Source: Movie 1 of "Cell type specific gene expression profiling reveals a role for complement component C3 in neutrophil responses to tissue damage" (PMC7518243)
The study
The authors profile gene expression in neutrophils, macrophages and epithelial cells of wounded zebrafish larvae, then use a line with a nonsense mutation in c3a.1, a zebrafish homolog of human complement C3, to test what this gene does in responses to wounds and infection.

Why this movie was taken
It is a representative live recording of neutrophils near a cut tail, used for single-cell tracking. Left panel: c3a.1+/+; right panel: c3a.1-/- (mutant in the whole animal). Larvae are 3 days post-fertilisation, anaesthetised, with the caudal fin transected by a blade. Neutrophils carry mCherry (mpx:mcherry) and appear white over a grey image of the tail. Coloured, numbered lines are tracks of neutrophils the authors selected. Spinning disk confocal, 50 µm z-stacks (11 slices), one image every 3 min; the printed clock runs from 00:00 to 00:57 (hours:minutes), about the first hour post-wound. Scale bar 50 µm.

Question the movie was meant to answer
How do neutrophils move in the wounded tail during the first hour, and does this differ between the two genotypes?

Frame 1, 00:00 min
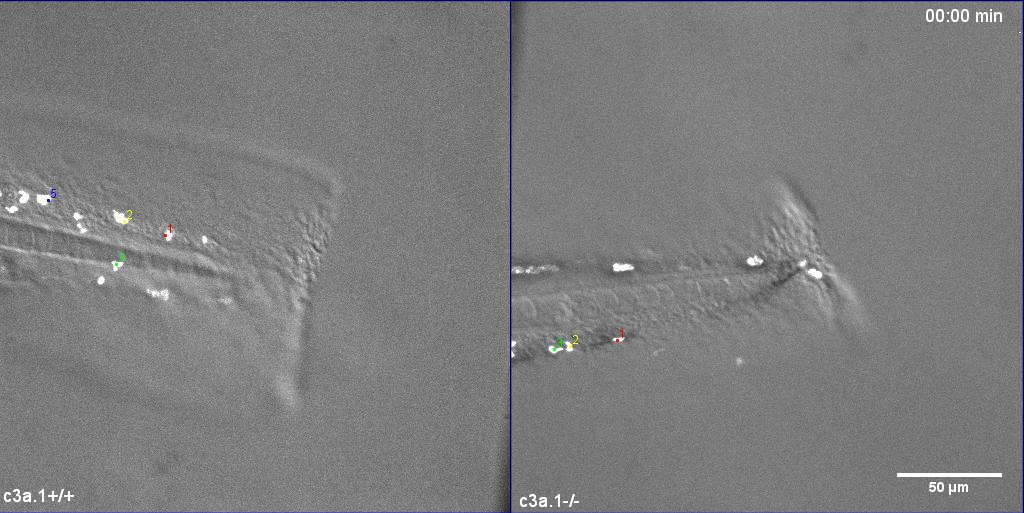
Neutrophils are the mobile part of this system, set in a tail made of a notochord, flanking tissue and a thin two-sided epidermal fin fold that has just been cut. In zebrafish larvae, the caudal haematopoietic tissue, ventral to the notochord, supplies neutrophils to tail wounds (PMC7604347). Other work shows that cut epithelium releases cues such as hydrogen peroxide, ATP and lipid mediators, and neutrophils crawl toward them by actin-driven protrusion and rear contraction. Complement C3 is cleaved to C3b, which tags surfaces and helps generate C5a, a strong neutrophil attractant, and to C3a, whose direct effect on neutrophils is unsettled (PMC9600402). Because c3a.1 is lost throughout the mutant, a difference could arise in the neutrophils or in their surroundings.

The wild-type image under this clock is a copy of the one shown under 00:12, so it gives the layout of the tail but not its state at time zero: mpx:mCherry cells lie along both sides of the notochord, none clearly at the cut, where the epidermis is ruffled, probably by contraction or crushing. In the mutant, tracked cells 1–3 are still well up the trunk side, but a few untracked labelled cells already sit at or near the wound, either early arrivals or cells there before the cut. Neither panel marks dorsal and ventral, and most mobile cells lie on opposite sides of the notochord in the two larvae, so they may be mounted in opposite orientations.

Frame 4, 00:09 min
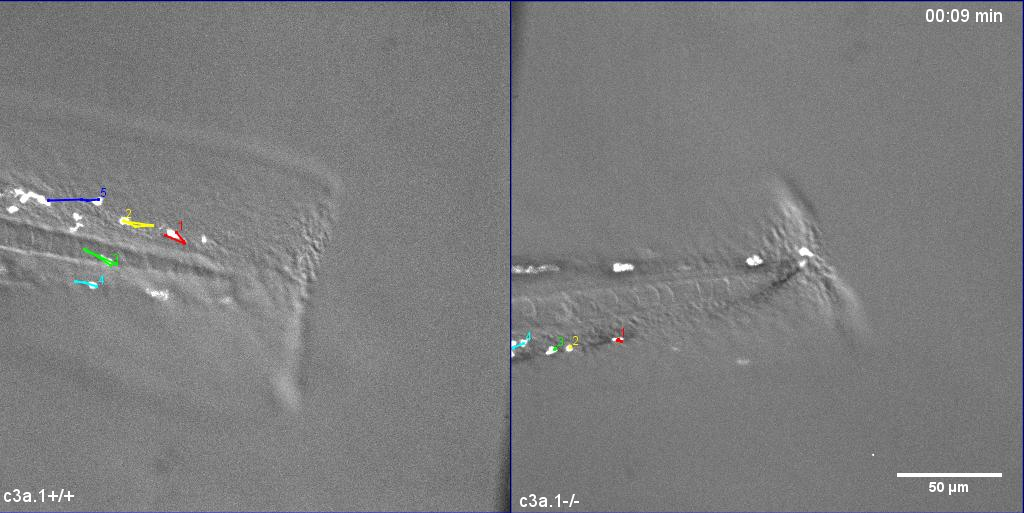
In the wild type, neutrophils are already motile but do not share a heading. The wild-type image shown at 00:00 is out of sequence, so movement can be read only from 00:03. From then, cells 3 and 4 crawl tailward by about 10 µm in 6 min and cell 5 by about 7 µm, while cells 1 and 2, which lie closest to the cut, slip headward by about 9 and 12 µm. Each cell keeps its direction over both intervals, so these are short persistent crawls rather than jitter. The first leg of each track that starts at 00:00, including the large first step of cell 5 and the apparent headward dash of cell 3, is not real movement. The notochord stays put, so this is crawling. A cue that is still weak, or competing local signals, could leave neighbours polarised in opposite directions. No tracked cell has reached the wound.

In the mutant, tracked cells 1–3 hardly move, and cell 4, entering at the trunk edge of the view, makes only a short advance. Yet an untracked cell at the cut moves about 11 µm along it, so c3a.1 loss does not abolish motility. Retention in their starting niche, distance from the wound or chance could explain the still cells.

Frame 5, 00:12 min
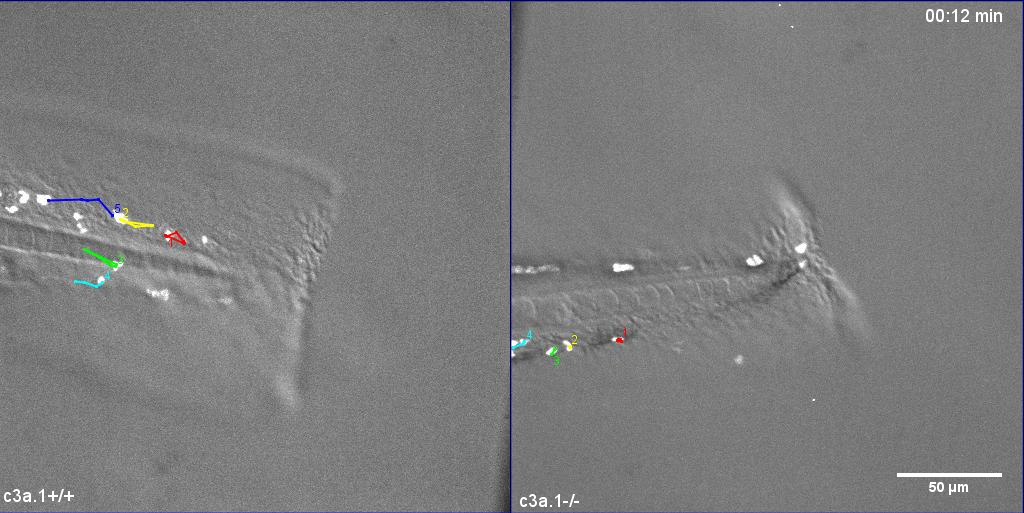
Wild-type neutrophils keep crawling without a shared heading, so attraction to the wound still looks weak or locally overridden. Cell 5 is the fastest, covering about 10 µm in 3 min as it turns toward the notochord and comes up against cell 2, which barely moves. No labelled body remains at cell 5's previous position, so this step looks like a real displacement. Their meeting could reflect a shared tissue path, chance or a signal between neutrophils (LTB4 relays such signals in other settings). Cell 3 advances about 6 µm tailward, cell 4 bends from its tailward course toward the notochord, and cell 1 slips back headward. Farther headward, a joined chain of labelled cells resolves into separate, rounder bodies, probably as protrusions retract.

In the mutant, tracked cells 1–4 stay nearly in place. The untracked cell at the cut rounds up and shifts slightly, so local activity persists. No tracked neutrophil has reached either wound.

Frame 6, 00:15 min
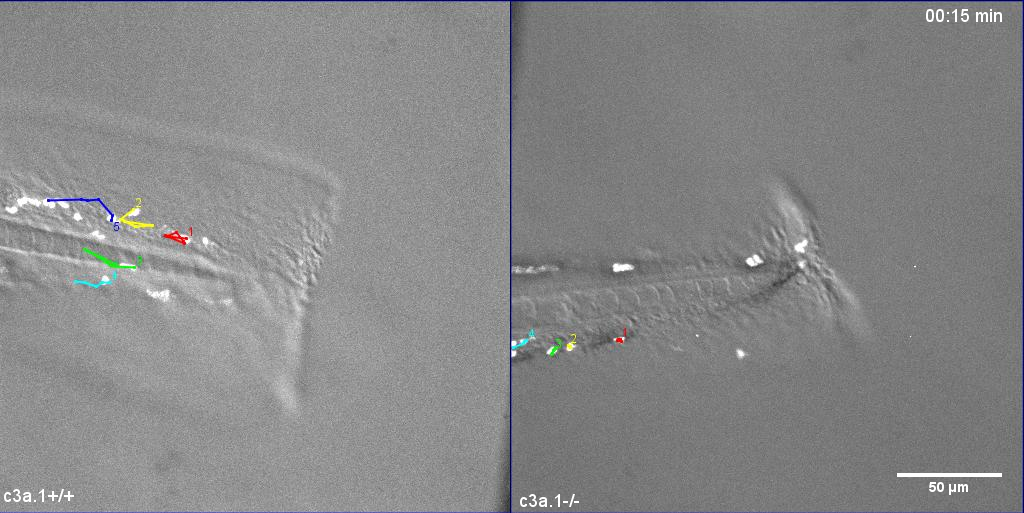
In the wild type, nearly all tracked neutrophils now share a bias toward the wound, because cells 1 and 2, which had been slipping headward, turn back. Cells 1, 2 and 3 each move about 8–9 µm with a tailward component, near 3 µm/min, and cell 4 creeps the same way. An untracked neighbour beside the notochord also appears to stretch and shift tailward by a similar distance. Cells 3 and 4 were already making tailward progress, so the change is that the laggards join them. Several cells repolarising together would fit a strengthening wound cue, but one interval cannot exclude chance. Cell 1 is only recovering ground it had lost, and cell 2 veers outward from the notochord. Cell 3, drawn out along the notochord, gains new ground, as expected of a polarised crawling cell.

Cell 5 slows to about 2 µm as cell 2 leaves it, so their contact was brief. The headward bodies link up again, so their earlier separation was a passing shape change.

In the mutant, tracked cells remain nearly in place, while the cell at the cut changes shape without clear travel. No tracked cell has reached either wound.

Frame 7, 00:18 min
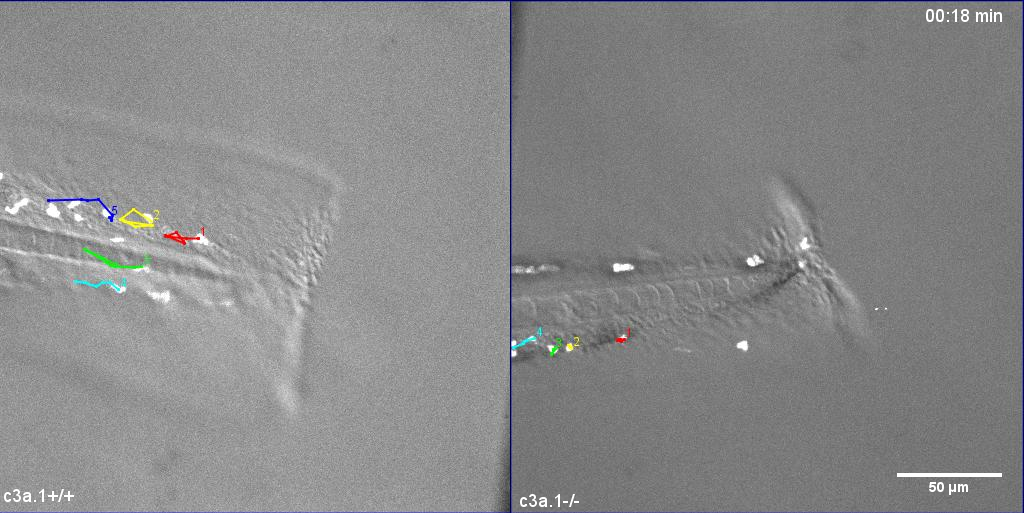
The wild-type neutrophils hold their wound-ward bias for a second interval, which weakens chance as the explanation and fits cells now polarised by a tissue cue, though still unevenly. Cell 2 swings back toward the notochord and travels about 11 µm, but only regains its earlier farthest point. Cell 1 moves about 6 µm onto new ground and meets or overlaps the untracked neighbour ahead, still roughly 60 µm from the cut. Cell 4 speeds up to about 5 µm, while cell 3 slows to 3–4 µm. The untracked cell beside the notochord advances another 9–10 µm, elongated along its path. Cell 5 pauses, so nearby cells respond differently, perhaps through local adhesion or differing sensitivity. The headward chain separates again, consistent with changing contacts.

In the mutant, tracked cells shift only slightly. The wound-edge cell compacts and moves a few micrometres, and an isolated cell in the fin fold, on the same side of the notochord as the tracked cells, also shifts slightly, showing continued local motility. No tracked cell has reached either wound.

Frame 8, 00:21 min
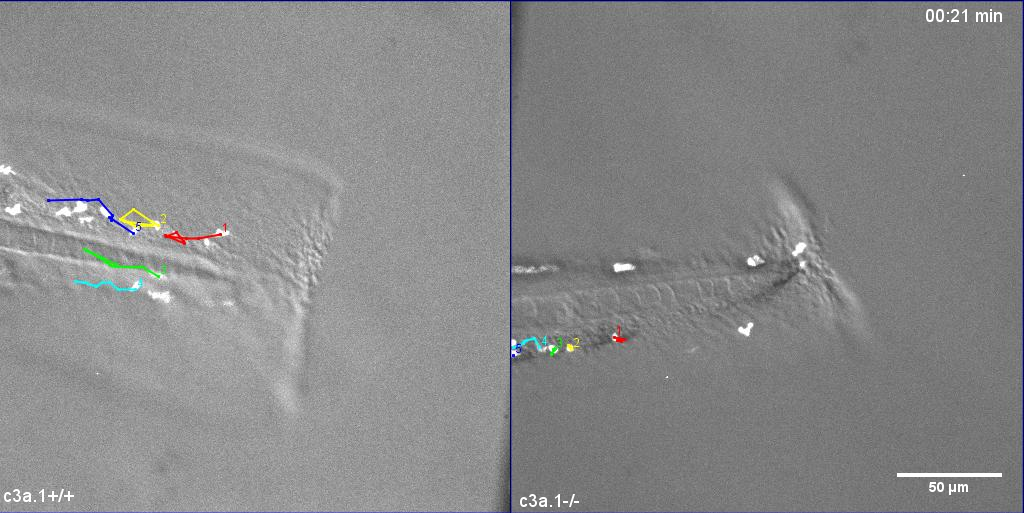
Wild-type neutrophils keep their wound-ward bias for a third interval, strengthening the case for a sustained directional cue, though its identity is unseen. Cell 3 moves about 9 µm and cell 4 about 7 µm tailward, while cell 2 nearly stalls. Cell 1 and its overlapping neighbour now separate into two bodies; the track follows the leading one about 10 µm to new ground, some 50 µm from the cut, but which cell leads is uncertain. Cell 5's apparent 13 µm step is doubtful too: a body remains at its old position, while the untracked cell beside the notochord disappears from its place, so the track may have switched to it.

In the mutant, cell 4 advances about 7 µm and cell 1 slips slightly headward. The isolated fin-fold cell forks and moves roughly 8 µm toward the notochord rather than straight to the cut. This suggests competing protrusions and shows that larger movements remain possible without c3a.1. No tracked cell has reached either wound.

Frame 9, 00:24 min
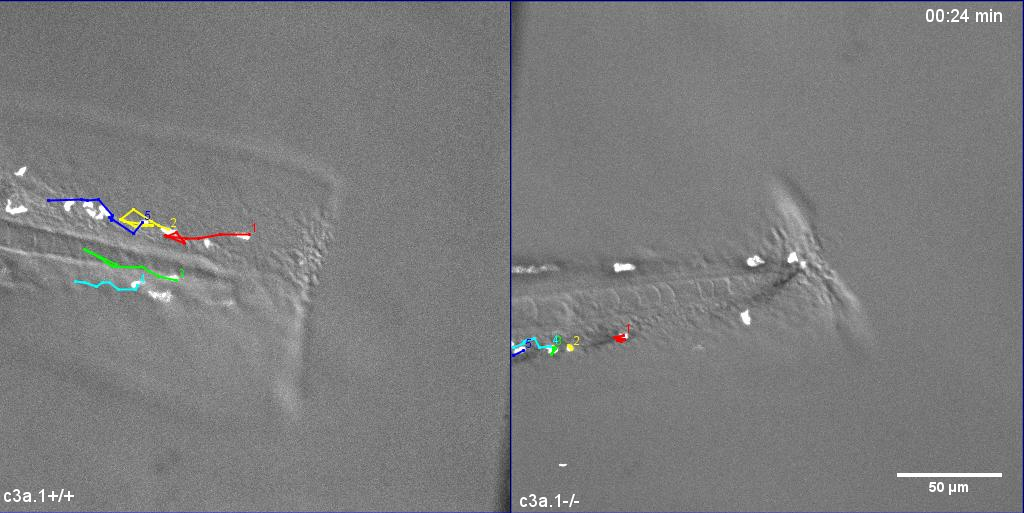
Wild-type neutrophils extend their wound-ward run, now led by a clear front-runner. Cell 1, a single tapered body, covers about 14 µm (near 4.5 µm/min), its fastest recent step and almost straight, ending roughly 40 µm from the cut. Its former neighbour stays where it was, so the leader is crawling rather than being carried by the tissue. Persistent actin-driven protrusion up a steepening cue would fit, though the cue is unseen.

Cell 3 advances about 9 µm along the notochord and cell 2 about 6–7 µm, while cell 4 stalls. Cell 5's track bends away from the notochord behind cell 2, but its identity remains doubtful. Neighbours under one cue are thus still advancing in turns.

In the mutant, cells 1, 4 and 5 each move about 5 µm tailward, cell 4 coming up against cell 3 and cell 1 more than regaining its slip; cells 2 and 3 barely move. The fin-fold cell resolves its fork into one elongated body and continues some 5–6 µm toward the notochord, as if one protrusion won. The wound-edge cell compacts and shifts about 5 µm inward. No tracked cell has reached either wound.

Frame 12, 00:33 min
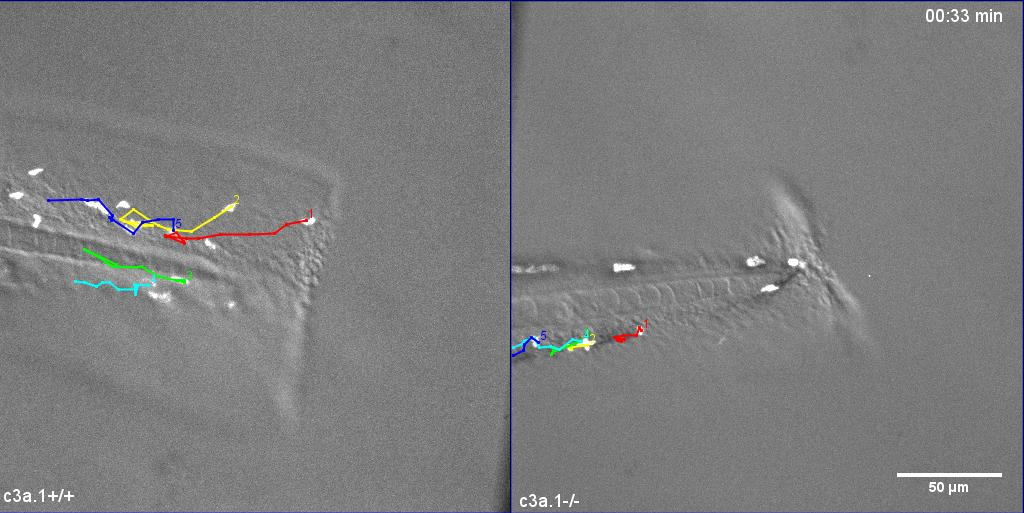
The wild-type front-runner is now completing recruitment. Cell 1 travels about 30 µm in 9 min, persistent though uneven, and reaches the ruffled wound margin roughly 10 µm from the cut edge, the first tracked arrival. Cell 2 makes a matching 30 µm run but bends away from the notochord into the fin fold, leaving it some 50 µm short. The two cells are probably responding to a broad wound cue along different tissue paths. Cell 3 almost stalls, cell 4 wanders before a short advance, and cell 5's track ends without a clear body.

The mutant's tracked neutrophils now mobilise together. Cells 1 and 5 advance about 8–9 µm tailward, cell 4 about 15 µm, and cells 2 and 3, until now almost still, move by more than 10 µm as cells 2–4 crowd together, so their earlier stillness looks like delay rather than incapacity. The isolated fin-fold cell elongates and crawls about 18 µm to beside the notochord end, close to the wound-edge cell; its earlier turn toward the notochord now looks like an indirect approach to the wound. No tracked mutant cell is near the cut, but these cells started farther away than wild-type cell 1.

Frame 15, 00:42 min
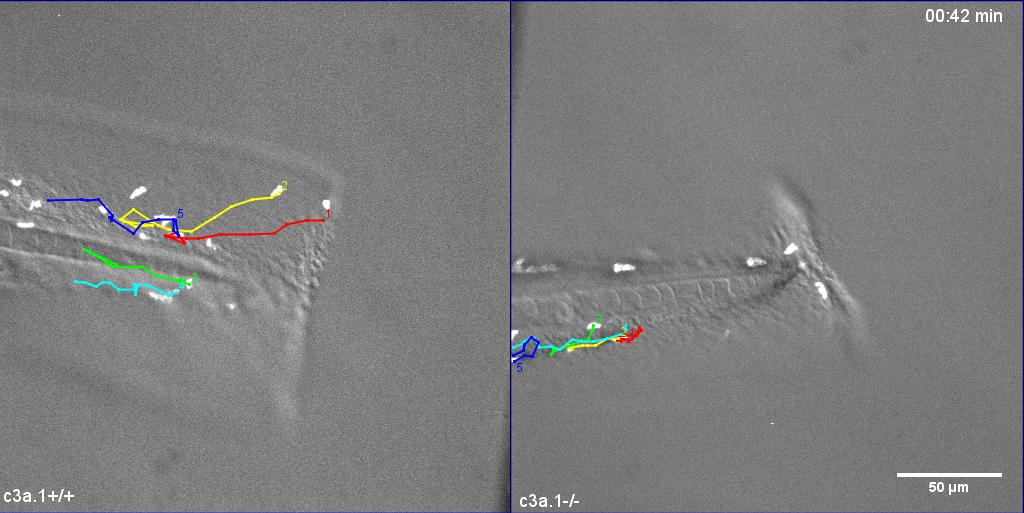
The wild-type response is now part arrival, part continued recruitment. Cell 1 reaches the cut edge within 3 min, then turns along it, away from the notochord, by about 7–8 µm and becomes compact, as if the edge is a barrier or the cue is now local. Cell 2 covers about 24 µm through the fin fold (near 2.7 µm/min), leaving it some 30 µm short. An untracked cell also leaves the trunk side for the fin fold. Cell 3 stays almost put, and cell 4's tailward track merges with a neighbouring labelled body, so its identity is uncertain.

Untracked mutant neutrophils show that wound entry is possible without c3a.1: the isolated cell most likely crawls about 25 µm past the notochord end to the cut, while the wound-edge cell withdraws some 13 µm, then returns to the margin on the other side of the notochord, although the two could have swapped when close. The tracked mutant cells are moving but poorly aligned: cells 2 and 4 advance, cells 1 and 5 turn headward, and cell 3 veers toward the notochord. Their earlier mobilisation has therefore not become a sustained shared run, perhaps because their cue is weaker at that distance.

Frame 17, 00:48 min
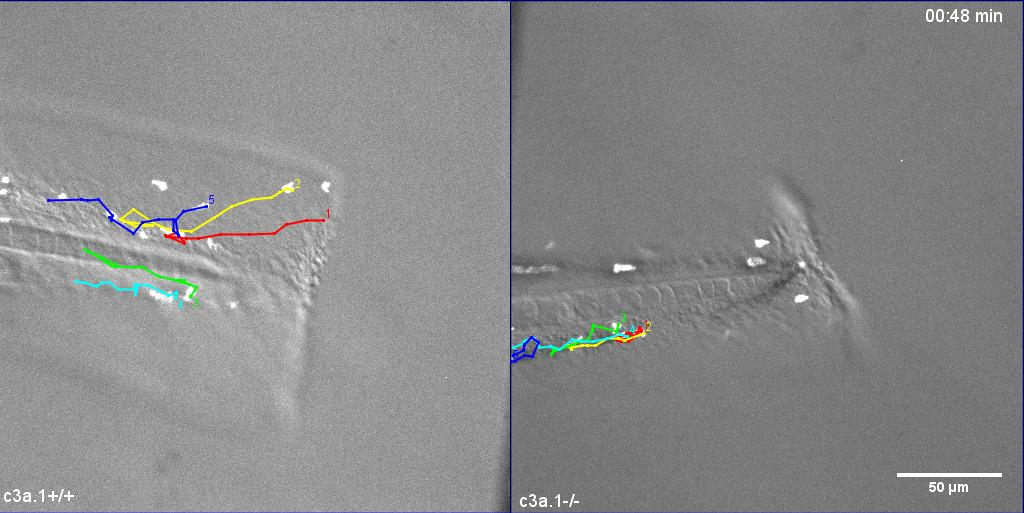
Wild-type recruitment continues as a stream through the fin fold, and arrival does not stop crawling. The first arrival, cell 1, which its track no longer follows, moves another 9 µm or so along the cut edge, farther from the notochord. Cell 2 slows and becomes more compact, about 25 µm short, perhaps pausing to repolarise. Cell 5's track resumes on an elongated body that enters the fin fold at nearly 4 µm/min, and an untracked cell there also advances about 10 µm. Cell 3 turns away from the notochord toward the cluster around cell 4, so the bias is not universal.

In the mutant, both wound-edge neutrophils turn back mainly between 00:45 and 00:48: one retreats about 14 µm and the one on the tracked cells' side about 9 µm, while the neighbour at the notochord end stays put, ruling out tissue drift. Weak local retention or ordinary wandering could explain this; two cells cannot separate these or assign it to c3a.1 loss. Tracked cells 2 and 3 advance about 10 µm tailward but remain crowded and far from the cut; cell 1's track also turns tailward and now ends on the same body as cell 2's, so those two identities are uncertain.

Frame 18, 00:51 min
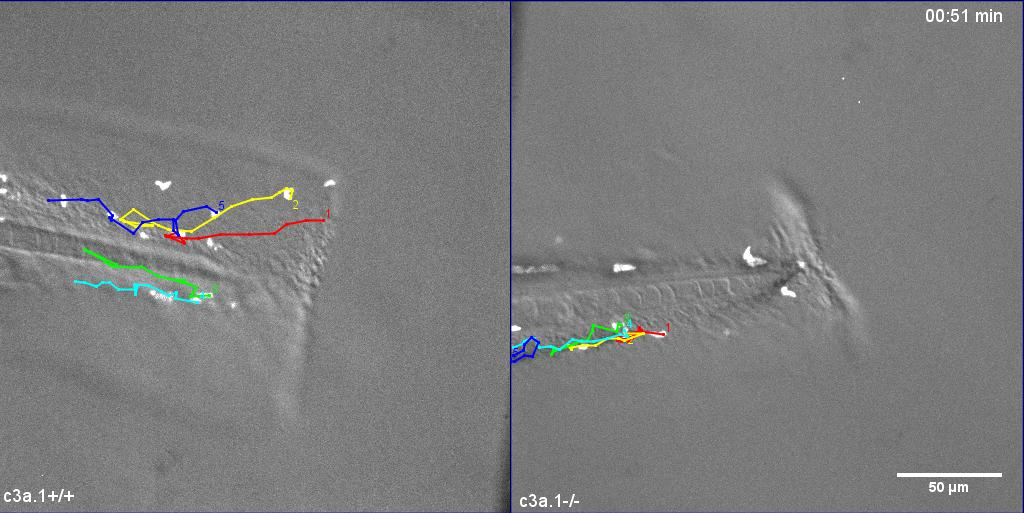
The wild-type wound response is no longer a simple tailward stream: neutrophils nearest the cut dwell locally while cells farther back keep arriving. The first arrival barely moves and flattens into an elongated shape at the margin, and cell 2 turns back toward the notochord side by about 4 µm, still about 25 µm short. Probably the gradient is shallow there or the cells are repolarising. Cell 5 advances about 5 µm and bends back toward the notochord. On the other side of the notochord, cells 3 and 4 each move about 9–10 µm tailward, so cell 3's detour was brief, though identities in that cluster remain uncertain.

In the mutant, withdrawal from the wound continues for a second interval, making a momentary wobble less likely. The wound cell on the tracked cells' side retreats another 7 µm or so, and the other meets its neighbour at the notochord end, forming a joined, forked body. Their contact could be chance or mutual signalling. Farther back, the track of cell 1 advances about 10 µm while that of cell 2 turns headward. Because both tracks left the same body, which cell went forward is uncertain, but one neutrophil has pulled ahead of the crowd.

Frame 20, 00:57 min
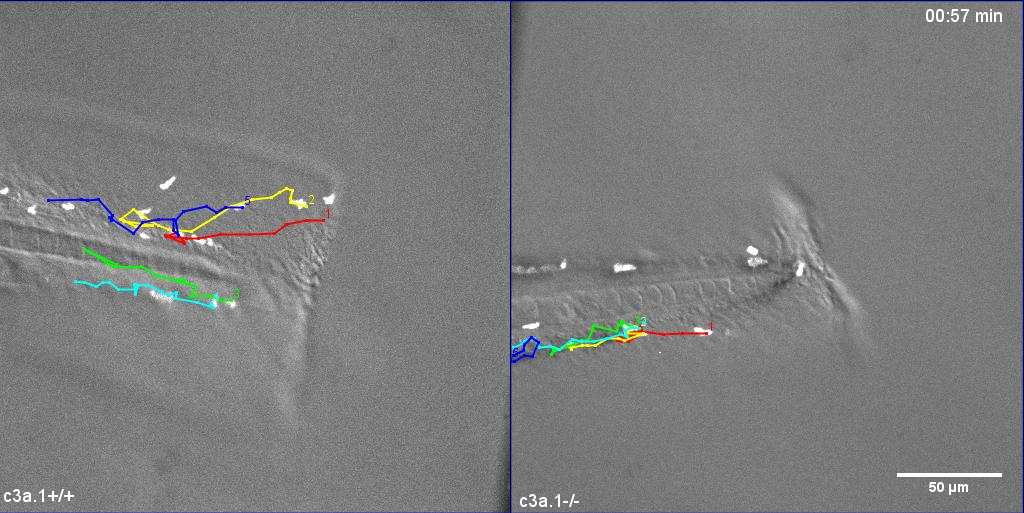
Wild-type neutrophils are still being recruited, while the first arrival patrols the wound instead of settling. It realigns along the cut edge and crawls about 7 µm back toward the notochord. Cell 2's pause ends with a step of about 7 µm, leaving it roughly 15–20 µm short of the cut and supporting the idea that it was repolarising. Cell 5's track gains about 13 µm, though its body is indistinct, and an untracked cell beside the notochord also creeps tailward. Cell 4's track gains about 7 µm, but cell 3's now ends on a body already there, so its advance is doubtful.

In the mutant, the wound cell on the tracked cells' side moves about 12 µm to the wounded notochord end and stays there, so its withdrawal was wandering, not lasting departure. The other wound cell and its neighbour separate. The cell now tracked as cell 1 breaks from the crowd, running 21 µm tailward (3.5 µm/min) but remaining over 50 µm away. Fast, directed crawling is therefore possible without c3a.1; later or less consistent recruitment would fit, but unequal starting positions in one larva each cannot establish it.

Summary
Neutrophils leave their places along the trunk and crawl to a cut, steered by cues the movie does not show. The wild-type image at 00:00 is a copy of the one at 00:12, so wild-type movement can be read only from 00:03. Until 00:12 cells 3–5 crawled mostly tailward while cells 1 and 2 slipped headward; from about 00:15 cells 1 and 2 turned back and most tracked cells shared an uneven bias toward the wound. This would fit a developing wound gradient. Cell 1 broke away around 00:24, neared the ruffled margin by 00:33, reached the cut between 00:33 and 00:42, then crawled back and forth along it. Cell 2 crossed the fin fold, paused around 00:48–00:51 and ended about 15–20 µm short, with others following.

In the c3a.1 mutant, tracked cells 1–3 barely moved until about 00:24, although cell 4 crept roughly 18 µm tailward between 00:06 and 00:24. All had mobilised by 00:33, but they crowded and turned in different directions. By 00:57 the cell tracked as cell 1 had run 21 µm tailward in 6 min, yet no tracked cell had reached the wound. A few untracked mutant neutrophils were at or near the cut from the start. Another probably arrived by 00:42, and those at the edge later withdrew or wandered. The notochord stayed in place, so these movements are crawling.

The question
Partly answered. Wild-type neutrophils went from mixed headings to persistent wound-ward runs (compare 00:09, 00:24 and 00:42), often at 3–4.5 µm/min, and one tracked cell arrived. Wild-type tracks 1–4 gained a net 65–75 µm from 00:03; mutant tracks gained from almost nothing (cell 5) to about 60 µm (cell 4). Most mutant cells started later and aligned less well (00:24, 00:42), although cell 1 reached 3.5 µm/min by 00:57. The visible difference is therefore in timing and consistency more than in ability to crawl. Unequal starting distances do not explain everything: wild-type cell 2 and mutant cell 1 began roughly 90–100 µm from the wound. But with one larva each, author-selected cells, doubtful identities (mutant cells 1 and 2 share a body at 00:48), no true wild-type starting image and differently shaped cuts, the movie illustrates a difference without establishing it or its cause.

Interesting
1. Wild-type neutrophils share a route: cell 5's later track enters the same fin fold as cell 2's and joins its path (00:45–00:57). This could reflect a tissue path or a signal from leaders. The overlap is clear, but cell 5's identity is doubtful. Test by photoconverting single neutrophils, imaging matrix, and blocking LTB4 signalling, which drives zebrafish neutrophil clustering at wounds (PMC7372224).

2. Wound-edge neutrophils keep moving: the wild-type arrival patrols the margin, while two mutant cells turn inward from 00:48, one later settling beside the wounded notochord end. Weak retention without C3 is possible, but so is normal wandering; confidence in a genotype effect is low. Test by measuring dwell time and reversals in many larvae over several hours.

3. Some labelled cells barely move while neighbours crawl, notably two beside the mutant notochord and one beside the wild-type notochord, each on the side away from most mobile cells. They may be adherent or unresponsive neutrophils, or not neutrophils at all. Their stillness is clear; their identity is not. Test with a second neutrophil marker, a calcium or PI3K activity reporter, and a local chemoattractant source.

